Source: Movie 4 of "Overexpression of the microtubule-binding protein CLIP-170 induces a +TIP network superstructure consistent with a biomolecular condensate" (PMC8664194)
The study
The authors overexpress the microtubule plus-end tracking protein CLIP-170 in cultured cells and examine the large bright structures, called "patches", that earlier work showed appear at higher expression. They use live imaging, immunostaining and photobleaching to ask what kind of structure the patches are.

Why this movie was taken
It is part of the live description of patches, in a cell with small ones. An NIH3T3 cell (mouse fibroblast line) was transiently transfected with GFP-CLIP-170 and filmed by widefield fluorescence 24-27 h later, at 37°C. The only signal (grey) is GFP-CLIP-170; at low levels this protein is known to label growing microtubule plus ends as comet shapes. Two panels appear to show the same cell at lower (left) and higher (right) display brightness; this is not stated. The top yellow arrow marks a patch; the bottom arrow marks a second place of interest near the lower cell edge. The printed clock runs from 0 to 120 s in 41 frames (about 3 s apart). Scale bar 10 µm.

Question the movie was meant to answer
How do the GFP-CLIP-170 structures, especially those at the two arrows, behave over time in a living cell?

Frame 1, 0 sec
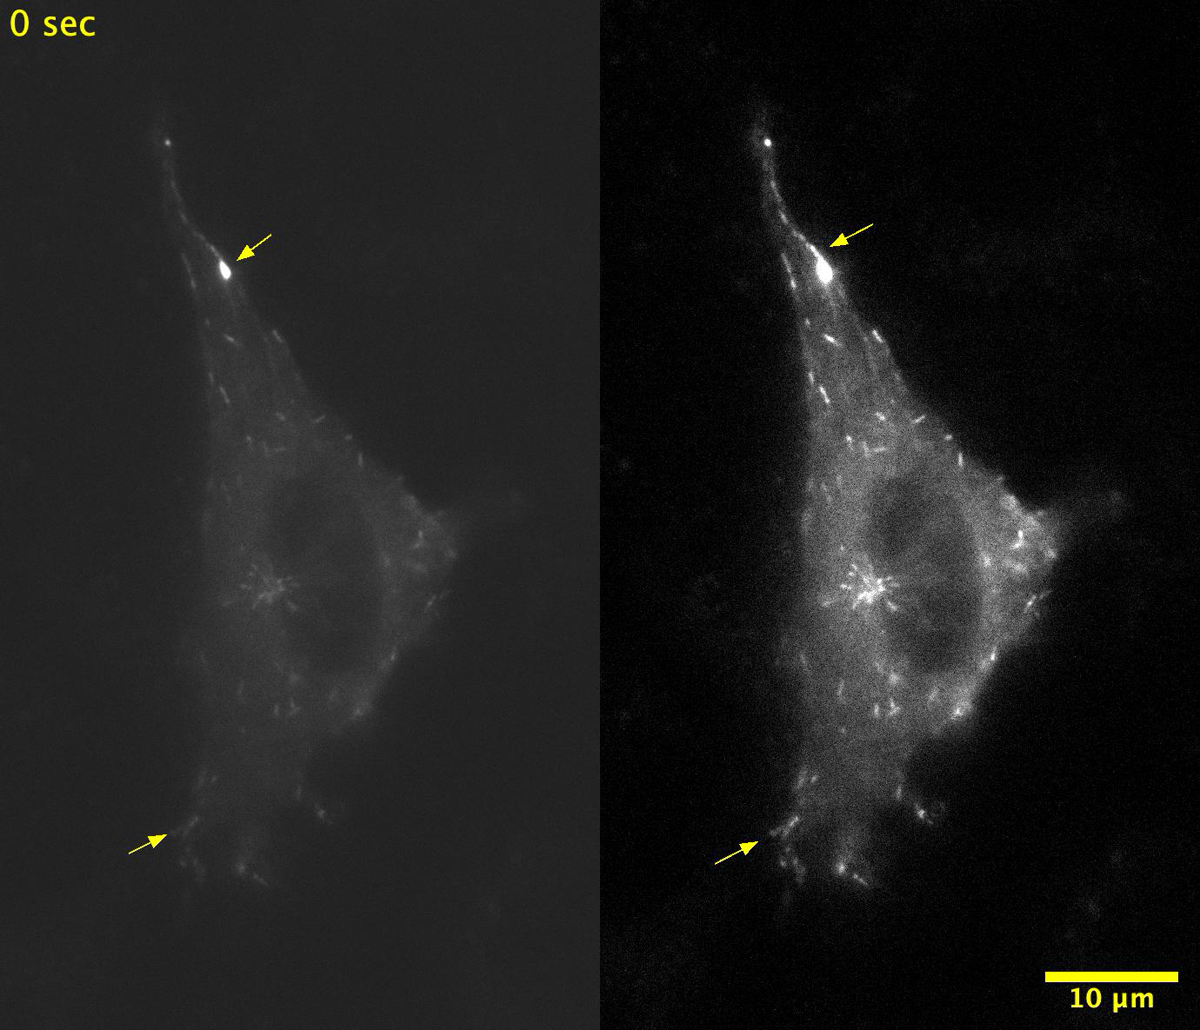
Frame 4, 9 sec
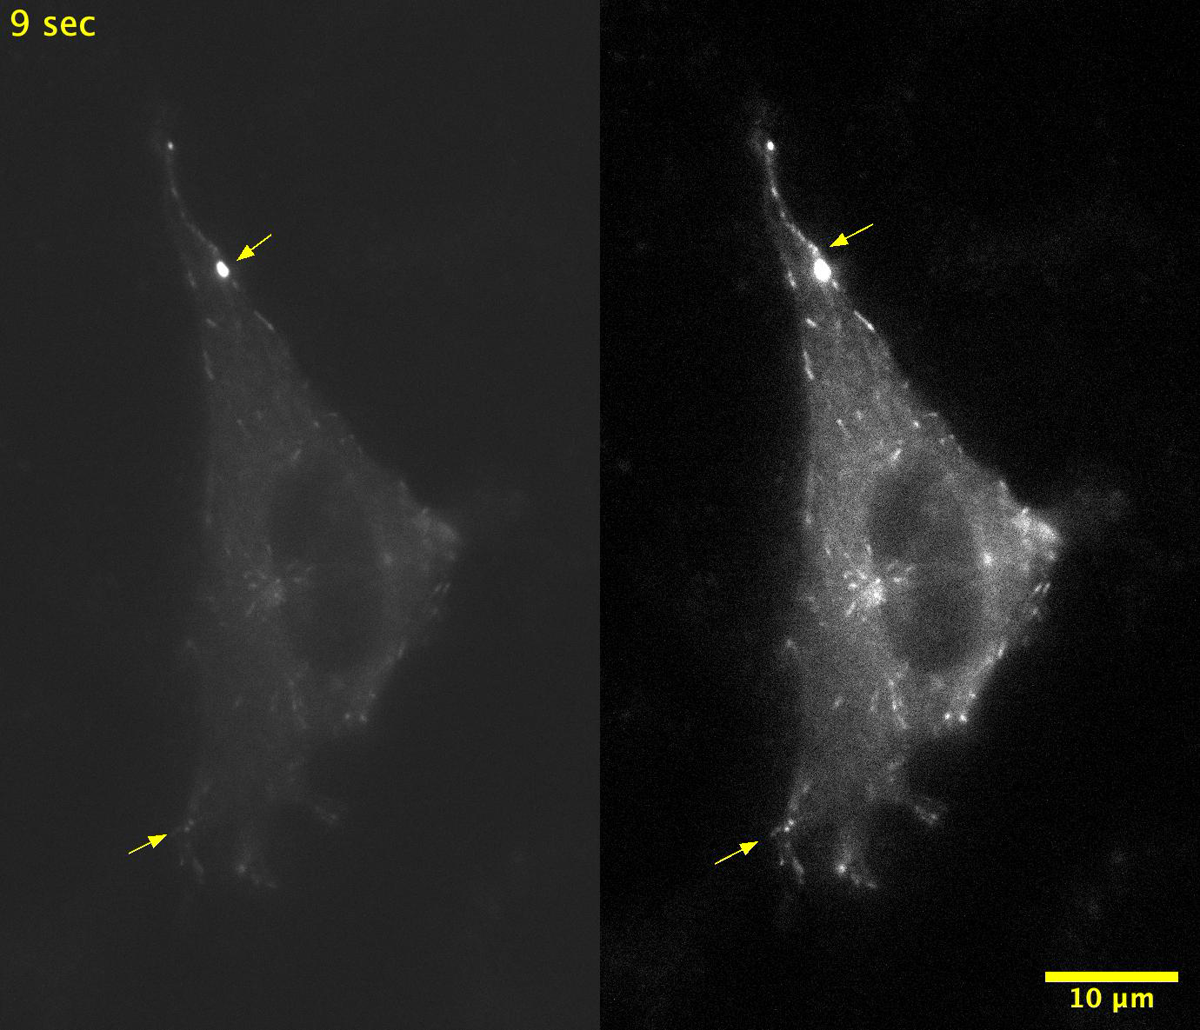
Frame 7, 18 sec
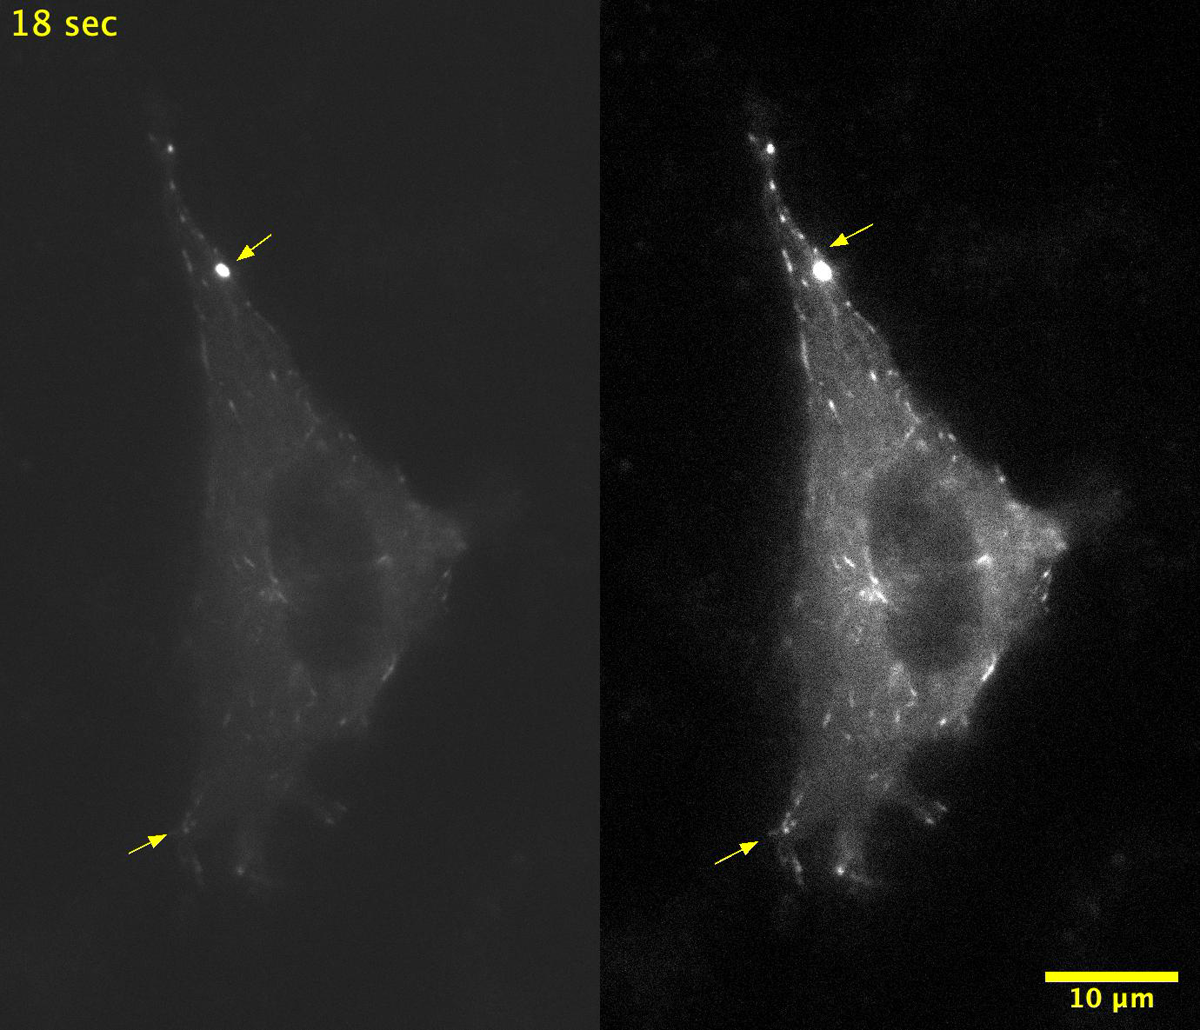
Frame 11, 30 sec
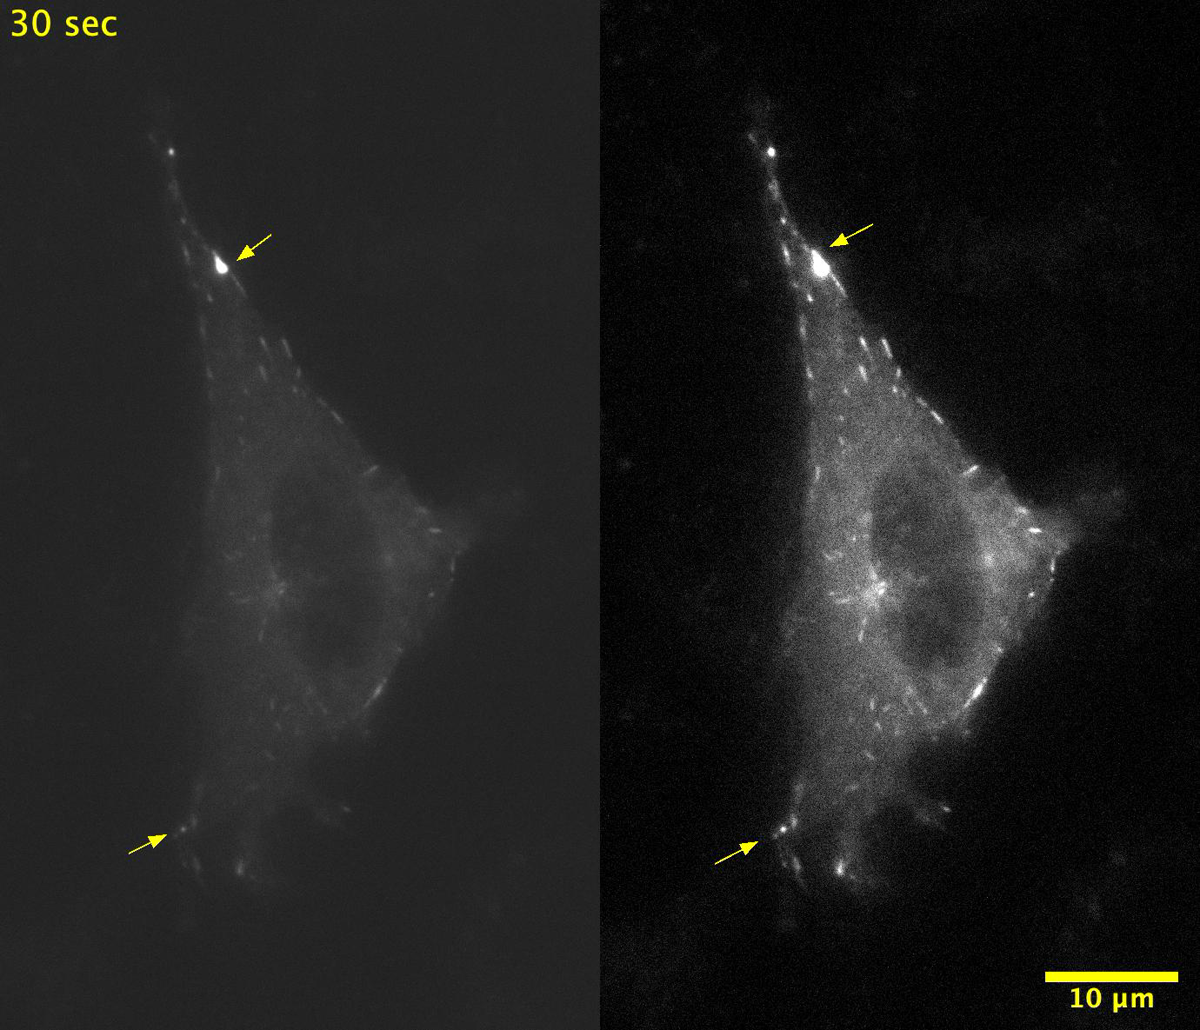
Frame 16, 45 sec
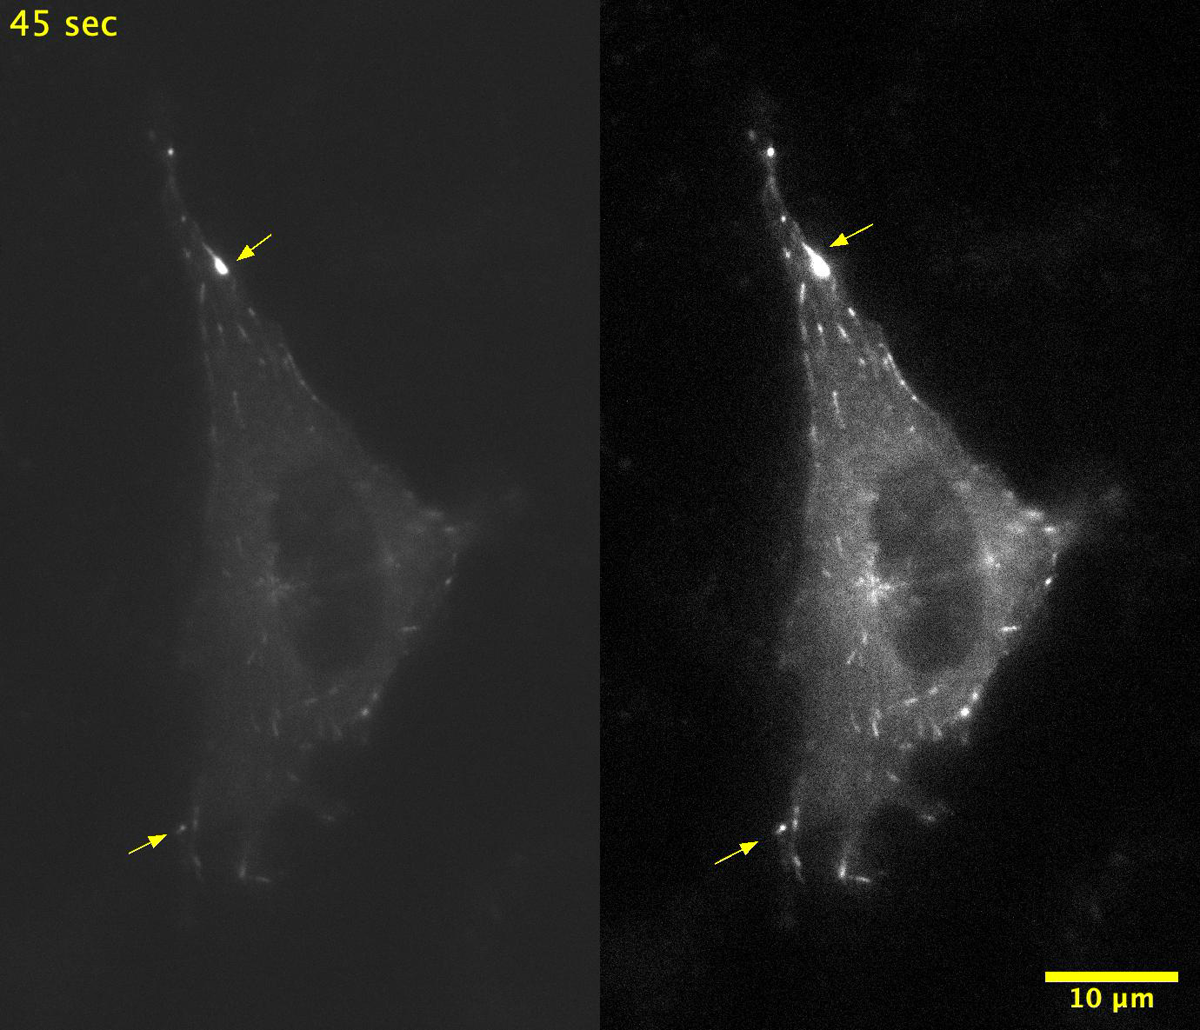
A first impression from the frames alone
Loose clusters at the edge gather into one compact, persistent spot, possibly by coalescence. Seen: small irregular clusters at the start rearrange, two neighbours lie close together at 24 s, and one brighter compact spot occupies the place at 27 s and remains afterwards. Established: liquid-like assemblies can fuse and then round up, whereas a plus-end comet would move on or fade. Inference: small CLIP-170 assemblies may have merged, giving a possible birth of a patch within view. At 3 s sampling, one cluster may instead have left focus or faded while the other grew.

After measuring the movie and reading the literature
Bright spot at cell edge gains material
In one event in one cell, a small bright spot of a microtubule-tip protein brightened as a neighbouring speck met it and then stayed for over a minute, but a microtubule tip passing by explains this at least as well as two droplets fusing.

This is one event in one cell. The tests that would decide it, a microtubule or EB marker and several frames per second, cannot be run on this film, so cause and mechanism are untested.

At the lower edge of the fibroblast, irregular GFP-CLIP-170 streaks shuffle for about 20 s. At 24 s two maxima lie about 0.5 um apart; at 27 s one compact bright spot stands there and remains to the end. Only 7 of 1712 track fragments in this cell last 20 frames or more, and this is one of them, though most fragments are very short.

The reader's wording needs correcting. A spot already sits at nearly the same place in frames 4-7, so this is a gain, not a birth. A satellite remains on the outer side in frames 10-12, so the gathering is incomplete. The spot brightens to about frame 22 and then loses about half its signal.

The reader's refuter was that the later spot would match only one cluster. It does not: it is 1.34 times the brighter one, and the total with the satellite changes by 4%. But this is weak support for fusion, because 19 of 40 ordinary frame pairs also agree within 4%. Rounding or a neck cannot be resolved.

Positions slightly favour a passing object. One component stays put while the other steps outward through frames 8-11, and fits with unseeded starts find the same path. Signal at the outer site rises to 39-55 grey levels in frames 10-12, from 12-30 before. Against this, that site was never empty, frame 8 has more than one acceptable fit, and a profile along the axis does not separate the pair in frame 9 or the satellite in frame 10. I therefore put passage with some transfer at one half, fusion at a quarter.

A search for pairs becoming one lasting spot gave 7 events forwards and 11 backwards here, and 46 against 47 in the low-expression movie. Apparent merges are as common as apparent splits, as traffic would give. Refocusing, drift and saturation do not explain the change.

The paper already labels this arrow "apparent micro-condensates", describes comets passing through the patch at the other arrow, and cites Movies 3-4 for fusion and fission. Figures 2-6 do not show this event; the supplementary PDF was unavailable. Merging of +TIP puncta has been counted in living yeast. What is left as new is one ambiguous, unreported instance of a known behaviour.

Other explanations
1) Coalescence of two micro-condensates. For: the spot is 1.34x the brighter component, so the reader's stated refuter (matches only one cluster) is not met; long persistence. Against: conservation within 4% is ordinary (19 of 40 frame pairs); an outer satellite leaves; merges are no commoner than splits (7 against 11); necking or rounding cannot be resolved. Probability 0.25. 
2) Several microtubule tips converge and stall at the edge without fusion, or one spot grows while the other fades. For: flux rises gradually from frame 4 to 22, comets run to this edge. Against: a compact spot lasting 32 frames is uncommon here. Probability 0.2. 
3) Focus or display artefact. Against: no global or neighbour sharpening, no drift jump. Local height change is untested. Probability 0.05.

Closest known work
Nearest: PMC8664194 (opened; source). Same protein and movie; claims fusion, fission and comet passage through patches. Left as new: only the timing and flux of this one unreported event at the bottom arrow. 
PMC9859758 (opened in passages): yeast Kar9 puncta merge in living cells and stay together, every 2.6 min, splits two-fold less frequent; same kind of event, different organism and proteins, and counted. 
PMC11782662 (opened in passages): Bik1, the yeast CLIP-170, forms liquid droplets in vitro; cites CLIP-170 condensates in cells; no edge event seen in the passages. 
PMC12661437 (opened in passages): EB1/EB3 droplets and co-condensation with CLIP-170; no such event seen in the passages. 
PMC9859754 (not opened; abstract only): Mal3/Tea2/Tip1 droplets at growing tips.

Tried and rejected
Global refocus or drift jump and neighbour sharpening: not found. Saturation as the cause: the dim panel also rises, r4 1253 to 1590. Only one component surviving unchanged: disfavoured (1.34x). Flux conservation as proof of fusion: rejected, 19 of 40 frame pairs pass. Pair-to-one detector as proof of fusion: rejected, it finds frame 9 but gives as many events reversed. First free-width fits hit their width bound and missed the frame 10 satellite, so were replaced by fixed-width fits, then repeated with unseeded starts. Panel calibrations differed between estimates, so left and right are compared only as ratios.

